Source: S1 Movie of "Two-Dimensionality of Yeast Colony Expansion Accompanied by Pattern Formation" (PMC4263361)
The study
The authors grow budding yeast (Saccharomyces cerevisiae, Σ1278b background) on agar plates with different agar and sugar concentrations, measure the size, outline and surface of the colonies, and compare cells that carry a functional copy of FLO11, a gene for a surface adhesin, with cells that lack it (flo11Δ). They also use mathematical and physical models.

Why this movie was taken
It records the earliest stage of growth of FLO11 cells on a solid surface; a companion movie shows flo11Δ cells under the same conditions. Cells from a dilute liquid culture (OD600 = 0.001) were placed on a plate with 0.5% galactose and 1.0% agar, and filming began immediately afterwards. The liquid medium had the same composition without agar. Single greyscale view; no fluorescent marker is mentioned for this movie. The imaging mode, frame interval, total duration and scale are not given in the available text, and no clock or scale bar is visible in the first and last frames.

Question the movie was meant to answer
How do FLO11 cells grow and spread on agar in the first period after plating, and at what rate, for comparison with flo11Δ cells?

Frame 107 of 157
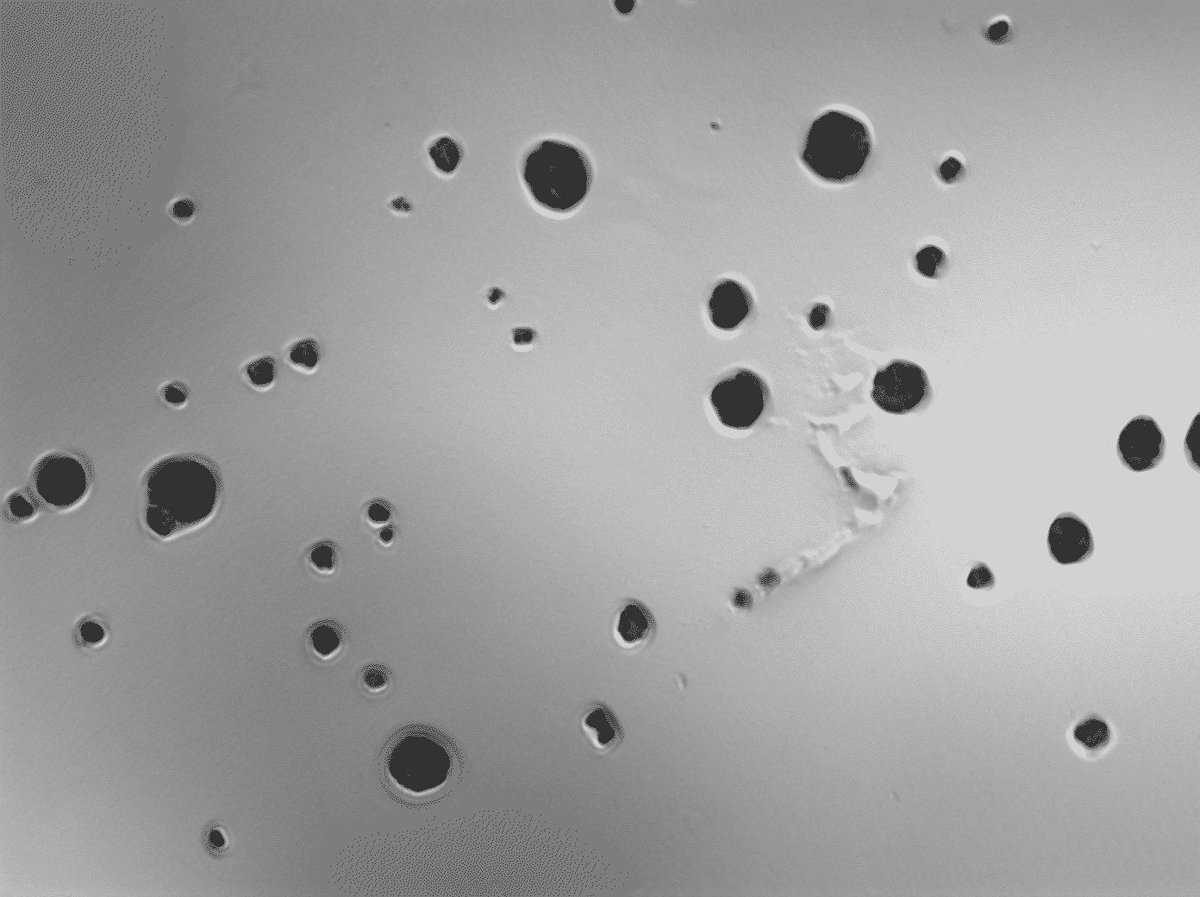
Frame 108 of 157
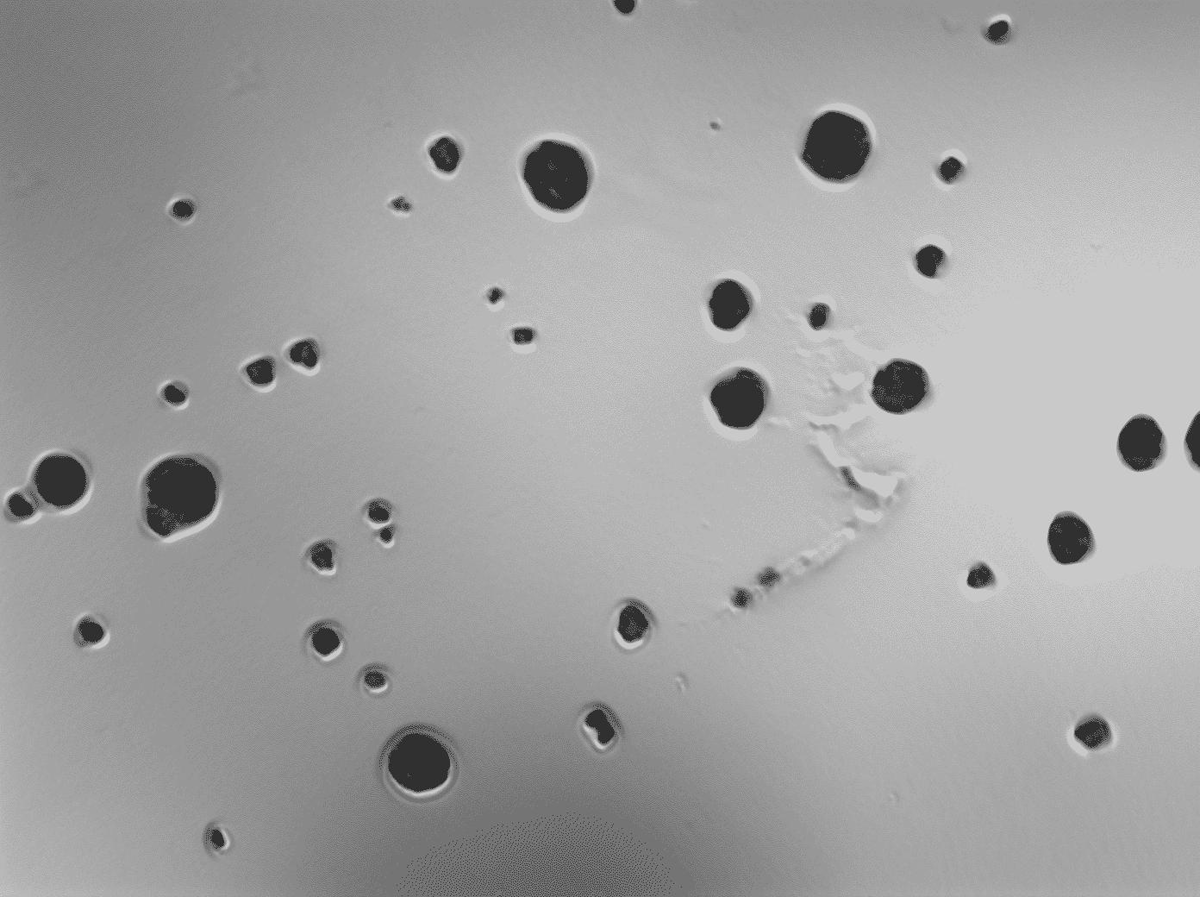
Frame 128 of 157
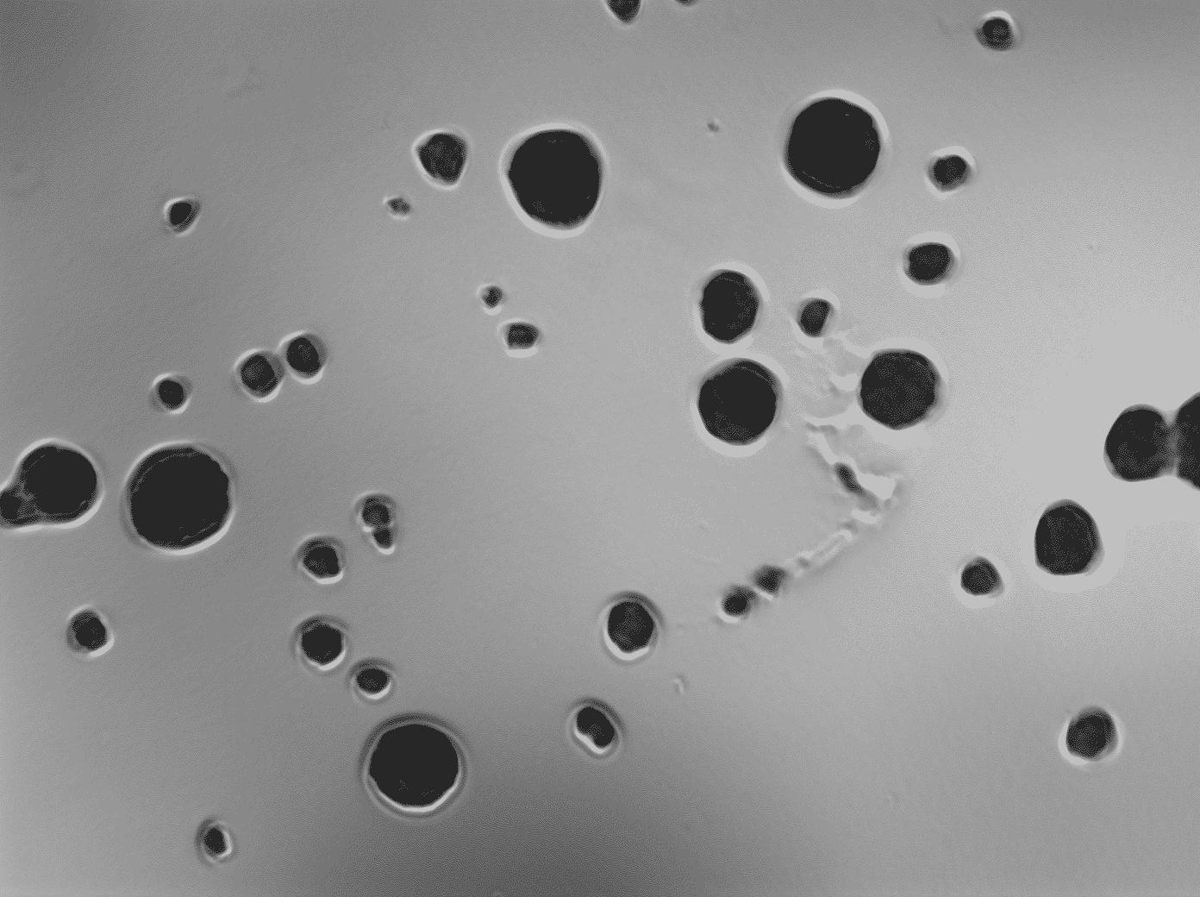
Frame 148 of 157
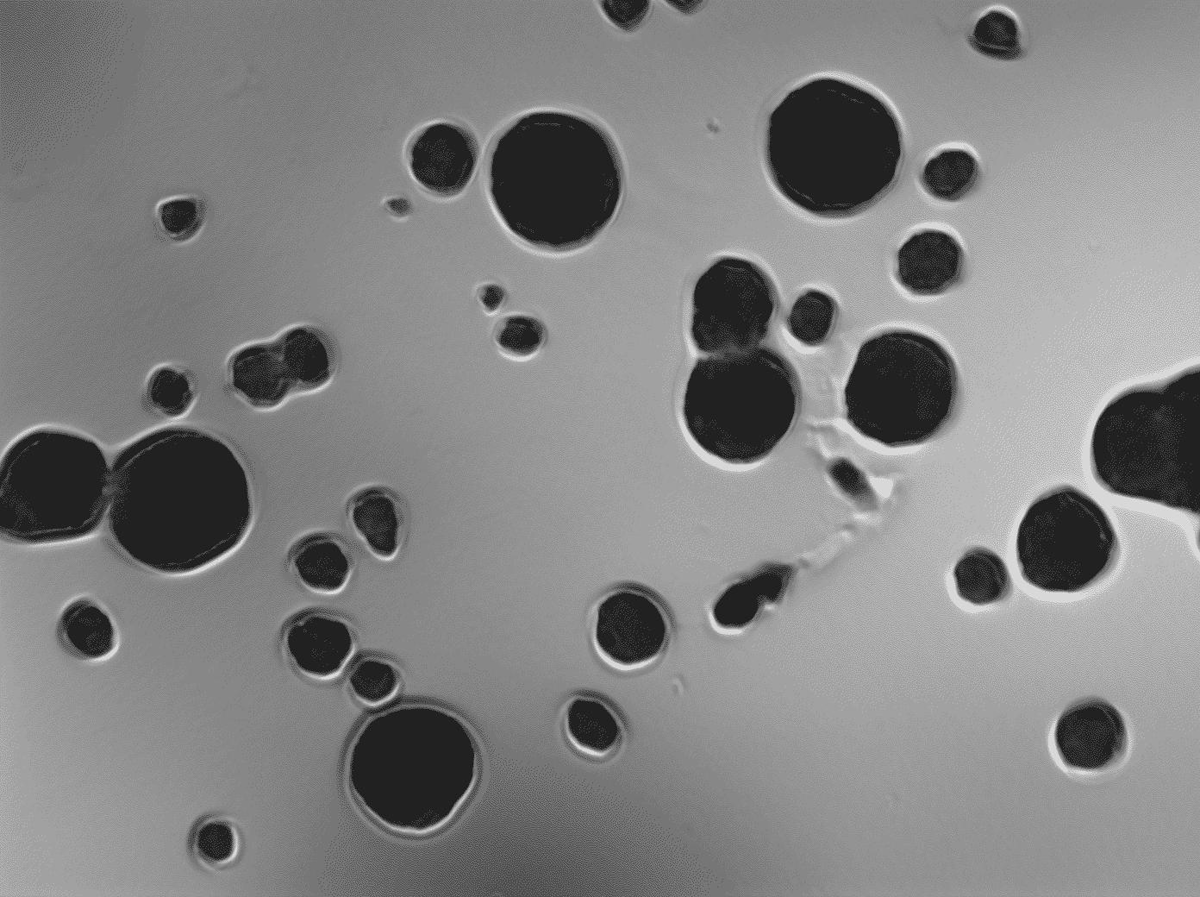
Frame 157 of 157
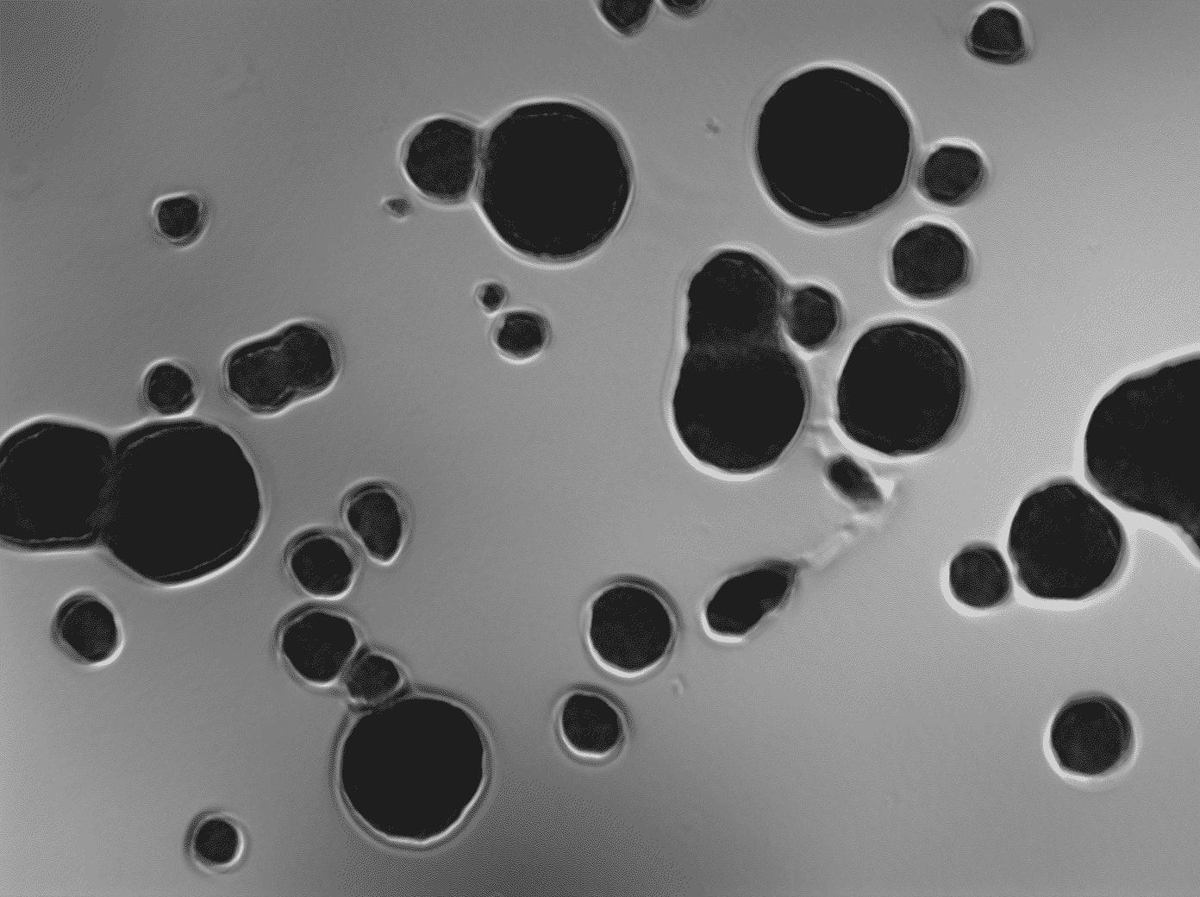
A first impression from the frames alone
A thin grey bridge seems to span the gap faster than the colonies' expansion should widen it. Seen: the far-right pair is separate at frame 121, and by frame 125 a paler bridge covers most of the facing lobe's height. The pair left of the scar barely touches at frame 143, and by frames 148-152 its neck is nearly as wide as the upper colony. Paler seams appear within about five frames at other contacts, and the older ones darken later. Inference: at under 2 percent width gain per frame, two circles overlapping by simple expansion should have a neck of roughly half the colony width after five frames, so something seems to fill the crevice first. Merged water menisci could draw a thin sheet of cells into the gap, which then thickens by division. This would split fusion into a fast capillary step and a slow rounding step.

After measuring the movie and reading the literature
Most yeast colonies join as growth predicts
When neighbouring yeast colonies touch, four of five measured bridges first widened about as fast as the colonies' own spreading predicts, and a pale seam lingered between them with or without the FLO11 adhesin.

What the bridge is made of cannot be tested here: one grey view cannot tell cells from water or lensing. What can be tested is whether it outruns growth, and in most contacts it does not.

Yeast colonies growing from single cells meet their neighbours late in this 26-hour film (10 minutes per frame). The first reader saw pale bridges and proposed that merged water films pull a thin sheet of cells into the gap before the colonies arrive.

The bridges are real. Three FLO11 pairs join at frames 127, 144 and 147; a fourth joins only at frame 157, after several frames in which only its halos touch.

I grew each pair's outline by the advance of its free edges, allowing for blur measured on those edges. Five frames after contact, observed and predicted necks were 56/49, 57/56 and 66/62 pixels in FLO11 and 50/58 and 69/74 in flo11Δ: four of five are within or below the range of growth. Simulated plain disks passed the same test, and a simulated 5-pixel sheet was detected at one and three frames. At those times three of five real contacts show no excess, one is mixed, and one, the far-right pair, does exceed (40/20 at one frame). That pair is cut by the image edge, so its speed is partly borrowed.

Other results go against my reading. With no blur allowance, or with a lighter threshold, all three FLO11 pairs exceed prediction at five frames. A sheet thinner than the simulated one is not excluded. The gap speeds up just before contact in two pairs and slows in three.

Two features remain in all five contacts. The seam stays pale for about 5-10 frames, where overlapping edges should be nearly black. And by nine frames the neck is 6-25% wider than growth predicts. The likeliest cause, which is untested, is that two thin margins meet in a valley that thickens by growth while its end notches fill from both flanks. Facing edges that look flattened beforehand would make the closure look sudden.

Two of two flo11Δ contacts also bridge with a pale seam, so FLO11 is not required. The paper cites both films only for similar expansion rates, and the figures I opened show no contacts between microcolonies. Sibling Bacillus colonies are already known to show flattened edges, a passing gap and abutment without mixing. What is left is a small time course in five yeast contacts. Height imaging and two-colour strains would settle it.

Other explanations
1. Capillary sheet of cells filling the gap first (the reader's idea), about 12%. For: P1 40/20 px at +1; late speed-up of the gap in P1 and Q2; halos join into fillets before the dark fronts meet; light-threshold necks exceed prediction in FLO11, as a pale thin layer would. Against: P2, Q1 and Q2 show no +1 or +3 excess where a synthetic 5-px sheet gives 19/0 and 31/23; P3 is mixed; cells and water cannot be told apart.
2. Pure optics (halo overlap, defocus), about 10% as the whole story. For: P4 before frame 157 is only halos; light thresholds are most affected by halos. Against: bridges darken steadily into continuous colony.
3. Notch rounding by tension or by growth converging from two flanks: likely a real minor part (5 of 5 at +9), cause untested.
4. FLO11 adhesion needed for bridging: under 3%; 2 of 2 flo11-delta contacts bridge too.

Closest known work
Nearest: PMC8522905 (opened at passages), Comment on 'Rivalry in Bacillus subtilis colonies'. Same: sibling colonies with flattened facing edges, a visible gap that later disappears, apparent merging; confocal shows they abut without mixing. Different: bacterium, colonies seeded 10 mm apart, days, two fluorescent strains; no neck-width measurement in the passages read. Left as new here: only the neck and seam time course in five yeast contacts.
PMC6411370 (opened at passages): single E. coli colonies with surface tension holding down a thin margin; may explain a pale seam; no contact between colonies in the passages read.
PMC7312624 (opened at passages): cell layout in yeast colonies; nothing on merging found.
PMC4616241 (abstract only): water surface tension in swarming B. subtilis.
Ten searches of titles and abstracts gave no measurement of neck growth between yeast microcolonies.

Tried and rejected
Two-circle overlap as the null: too crude, because outlines are polygonal. P1 right-hand speed of 0.00 was an image-edge failure; the left speed is used instead. The offset in a check was fitted to the first bridged frame, hence partly circular, and is replaced by the independent offset of a check. In a check, P3 was not separable at 0.35 and flo11-delta outlines at 0.8 gave unusable displacements. Pair P5 was dropped: its pale margins overlap early and its gap jumps with threshold. P4 has one bridged frame, so no neck course. A uniform pre-contact slowdown was rejected: 3 slow (P2, P3, Q1), 2 speed up (P1, Q2), and P4 is unclear. S4 was unusable.

